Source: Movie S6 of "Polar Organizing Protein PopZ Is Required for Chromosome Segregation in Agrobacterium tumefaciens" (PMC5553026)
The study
The authors delete popZ in the rod-shaped, polar-growing bacterium A. tumefaciens and use live fluorescence microscopy to examine growth, division, polar proteins and chromosome segregation.

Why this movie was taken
It follows a polar histidine kinase, PdhS2, in cells lacking PopZ. PdhS2 is fused to monomeric superfolder GFP (green) and expressed at low level from a plasmid; green brightness shows where the fusion protein is. Green is overlaid on a phase-contrast image (grey background, dark cells). Live cells on an agarose pad with growth medium, room temperature, wide-field, 100x objective. Single panel, 24 frames; no printed clock or scale bar, and frame interval and scale are not given.

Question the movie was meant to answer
Where is PdhS2-GFP in cells without PopZ, and does its distribution change as the cells grow and divide?

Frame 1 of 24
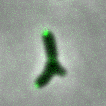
This is a single *Agrobacterium tumefaciens* cell lacking PopZ, a self-assembling scaffold that, in wild type, gathers at the growing pole. The species normally lengthens by inserting new wall at the new pole while the old pole stays inert, then shifts growth to mid-cell to divide. PdhS2 is a histidine kinase thought to act through DivK on the CtrA cell-cycle pathway; in other work on wild-type cells it sits mainly at new poles, so its position helps give the two daughters different identities. The movie tests whether PdhS2 still finds poles, and redistributes through division, without PopZ.

The cell already has three ends instead of two: two long arms and a short side branch. Ectopic poles like this are known when PopZ is lost, probably because growth is no longer confined to one site. PdhS2-GFP is strongly concentrated at the tip of the longest arm, slightly to one side, and more weakly at the tip of the other long arm, while the branch tip has no clear focus. So PdhS2 can occupy a pole without PopZ, though not every pole. The longest arm narrows where it meets the fork, with a faint PdhS2 signal there; this may be an early division site, but one frame cannot show that, or which poles are old or growing.

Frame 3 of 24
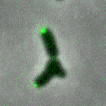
The cell is dividing: the narrowing suspected earlier is now a deep constriction, so it was a division site. Most of the pinching occurs early in the interval, and afterwards the neck is a thin, pale bridge holding less cytoplasm. The FtsZ-driven division machinery, not labelled here, is probably drawing in the envelope and building wall there, so constriction can proceed without PopZ. The straight arm tilts slightly about the neck, as a thinning joint would allow, but the two halves are not clearly separated.

The cut will give one rod-shaped daughter and one forked daughter that keeps the branch. PdhS2 stays strongest at the tip of the straight arm and weaker at the tip of the long forked arm. The faint PdhS2 signal at the neck sinks to the level of the cell body as the neck pinches, so the kinase is not gathering at the division site. In other work on wild-type cells, PdhS2 sits before division at the mother's new pole, which then becomes a daughter's old pole (PMC7003649). A strong focus at one outer tip fits that; the second, weaker one is less expected.

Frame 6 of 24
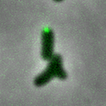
The cell has finished dividing into a rod-shaped and a forked daughter without PopZ. The neck still holds the two in line at first, then gives way abruptly, and the rod swings so that the new poles slip past each other and lie side by side, still touching. Both new ends are now blunt and rounded. Probably the last wall link was cut and pressure reshaped the ends, perhaps helped by growth there.

PdhS2 is now shared unequally. Its weaker focus at the forked daughter's long arm disappears in one step before the daughters part and does not return. The rod's old-tip focus stays as bright and the long arm's outline stays sharp, so bleaching or defocus is unlikely; release or turnover at that pole fits better. In the paper's companion movie that appears to show PdhS2 in cells with PopZ, an outer-pole focus also fades around division, though after the daughters part. The rod's focus becomes more central at its tip, perhaps because the cell rolled. Neither new pole has a clear focus, as in that companion movie.

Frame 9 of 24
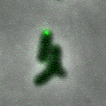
The forked daughter has resumed growth, mainly in the arm carrying its new pole. That arm lengthens steadily past the rod, while the long arm and side branch hardly change. This fits the species' habit of building wall at the new pole after division, so the habit can persist in this arm without PopZ. Without a wall label, though, growth at the tip cannot be told from growth along the arm; the steady advance makes simple tilting less likely. The rod tilts further early on but does not measurably elongate, perhaps because it restarts later or inherited less DNA, which is not labelled.

PdhS2 stays concentrated at the rod's old tip, and neither new pole gains a clear focus. A growing pole without PdhS2 is not abnormal in itself: in the paper's companion movie that appears to show PdhS2 in cells with PopZ, the growing pole lacks a distinct focus through most of elongation. What stands out is the rod, because there the outer-pole focus fades within a few frames of division, whereas here it stays.

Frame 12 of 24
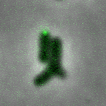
The forked daughter keeps growing through one of its three ends: the arm with the new pole extends at a roughly even pace until its tip nearly reaches the rod's old pole, while the side branch and long arm stay the same length. So this cell can still hold elongation to one arm without PopZ, even though it carries an extra pole.

The rod shows no elongation and swings until it lies parallel to the growing arm, probably drawn in by adhesion or surface tension on the pad. Its continued stall makes a brief delay less likely. In other cells lacking PopZ, a sibling that did not grow after division has been reported, with unequal sharing of genetic elements suggested as a cause (PMC5686542), but DNA is unlabelled here.

PdhS2 remains at the rod's old pole, its slight dimming at the end within normal flicker. The extending arm still gains no focus, so PdhS2 is not needed in a visible cluster for elongation; it could still arrive later in the cycle. Meanwhile the lasting cluster marks the daughter that is not growing.

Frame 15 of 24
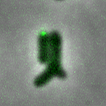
The forked daughter keeps elongating through the arm with the new pole, whose tip advances steadily, draws level with the rod's old pole and ends slightly beyond it. The side branch and long arm remain the same length, so growth is still held to one of three ends without PopZ. The rod stays about the same distance from the fork while the arm's tip moves past it. If the two cells adhere, that weakly favours wall insertion near the tip over growth along the whole arm, though a wall label would be needed to tell. No constriction has appeared in the arm, so a second division is not yet visible.

The rod still shows no clear elongation and now lies tightly against the arm; their blurred border is probably close packing rather than fusion. PdhS2 stays clustered at the rod's old pole, its brightness only flickering, and none gathers at the growing tip. Its position therefore appears stable rather than following growth.

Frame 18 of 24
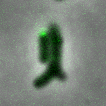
The forked daughter keeps lengthening through its growing arm, and the end of that arm now leans out of the focal plane. The tip advances well beyond the rod's old pole at about the same pace as before, but it turns paler and blurred while the rest of the cell stays sharp, so its apparent taper is probably mostly tilt rather than a truly narrower tip. The arm may be lifting off the pad as it grows against its neighbour.

A dark shoulder stands out on the flank away from the rod, near where the blunt tip lay at the start. It stays at nearly the same distance from the fork while new length appears beyond it toward the rod's side, which strengthens the case for wall insertion at or near the tip. The growth zone may have shifted off-axis. In cells lacking PopZ, growth poles can split and start branches (PMC5686542), but no second growing tip is visible yet.

PdhS2 remains clustered at the old pole of the non-elongating rod. None is seen at the advancing tip, although a weak focus there would now be hard to detect. The side branch and long arm still do not lengthen, and no constriction is visible.

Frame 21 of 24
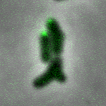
The forked daughter has begun a second division and now carries PdhS2 at its growing tip. The arm's end drops back into focus in one step, at full width and bent toward the rod's side at the shoulder, so the earlier taper was mostly tilt. In that same step a pale waist appears where the arm meets the fork, and it deepens little afterwards; the halves are still joined. Constriction here probably reflects FtsZ-driven division, and would again cut off an unbranched daughter and leave the fork behind.

PdhS2 forms a focus at the arm's tip, weaker than the one at the rod's unchanged old pole, and holds it to the end of the interval. It may have gathered while the tip was out of focus, so its start cannot be dated. Late arrival at the growing pole near constriction is also what the companion movie of probable PdhS2 in cells with PopZ shows, so this step may not need PopZ. PdhS2 shows no lasting enrichment at the waist.

Once the arm lies flat, the shoulder and tip move away from the fork together, by about a fifth of a cell width. Wall insertion may therefore have shifted toward the division site, as in wild type before division, though straightening could contribute. The rod still does not elongate.

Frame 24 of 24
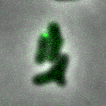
The forked cell finishes its second division without PopZ, again releasing an unbranched daughter and keeping the branch in the fork. The neck holds at first, then bends, and finally the two new ends slip past each other to lie side by side, still touching. As in the first division, the last wall link probably gave way under mechanical stress. The new daughter and the older rod tilt together, which suggests that they adhere. The fork's new-pole end looks longer, but rounding and early growth cannot be separated here.

PdhS2 at the new daughter's outer tip drops by about half early in the interval and merges with the cell body before the cells part. The tip stays sharp throughout, so loss of focus is an unlikely cause, and the visit to this pole was brief. This repeats the loss before the first separation. In the companion movie of probable PdhS2 in cells with PopZ, the outer-pole focus is also brief but lasts until just after separation, so its timing may be earlier here.

The non-elongating rod keeps its old-pole cluster, and neither new pole has a clear focus. Without PopZ, then, PdhS2 can still come and go at a growing pole around division; the clearest oddity in this lineage is the pole that does not release it.

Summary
*A. tumefaciens* normally adds wall at its new pole, then divides near mid-cell, while polar kinases such as PdhS2 help give the daughters different identities. This cell lacks PopZ and starts with three ends, probably because growth was poorly confined earlier. PdhS2 is strong at one arm's tip and weaker at another (frame 1). The cell constricts by frame 3 and separates by frame 6 into a rod and a forked daughter; the weaker PdhS2 focus is gone by then. From frames 6 to 18 the fork elongates through its new-pole arm, while its long arm, its side branch and the rod do not lengthen. The arm's end leans out of focus in frames 16–18, so its taper there is mostly tilt. It lies flat again from frame 19, when a second waist and a PdhS2 focus at its tip are first seen. By frame 24 the fork has released another unbranched daughter. Growth and division machinery therefore still work without PopZ, but daughters differ greatly in growth. Real times are unknown because the frame interval is not given.

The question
The movie answers partly. Without PopZ, PdhS2 can still cluster at poles, and its distribution does change with the cycle. A focus is seen at the growing tip around constriction (frames 19–21), halves by frame 22 and is gone by frame 23, before separation; the weaker focus at the fork's long arm likewise vanishes at frame 4. The tips stay sharp during both losses, so defocus is unlikely. In other work, PdhS2 sits at the mother's new pole before division, which then becomes a daughter's old pole (PMC7003649). The paper's companion movie, apparently PdhS2 in cells with PopZ, shows late arrival at the growing pole, loss soon after separation, and no clear focus at newborn poles. The coming and going seen here therefore resembles that pattern, perhaps ending slightly early. The clear departure is the rod, whose old-pole focus never fades (frames 1–24). One lineage in each case limits the conclusion. The movie's identity is inferred, but the neighbouring files carry the labelled PdhS1 and DivJ pair and a differently displayed ParB-like marker, which supports PdhS2 here.

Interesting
1. The rod that keeps the PdhS2 cluster does not elongate from frames 6 to 24. A non-growing sibling has been reported in other cells lacking PopZ, with unequal sharing of genetic elements suggested (PMC5686542). The rod may have inherited too little DNA, or be arrested at the stage before PdhS2 leaves the old pole. The stall is fairly certain, the cause is not. Label DNA and both chromosome origins with PdhS2, and compare many siblings.

2. The fork twice releases an unbranched daughter by cutting near the base of the same arm, while its side branch stays inert. The branch may be a split-off growth site that the fork retains like an old pole. The pattern is clear in this cell, its generality unknown. Pulse-label new wall with fluorescent D-amino acids and track FtsZ over several divisions.

3. A weaker outer-tip PdhS2 focus disappears before separation in both divisions, whereas in the companion movie it lasts until just after. Without PopZ, release or degradation could be timed earlier in division; confidence is low with so few events. Time the loss against cytoplasmic separation in many cells with and without PopZ, and follow the fusion in protease mutants.

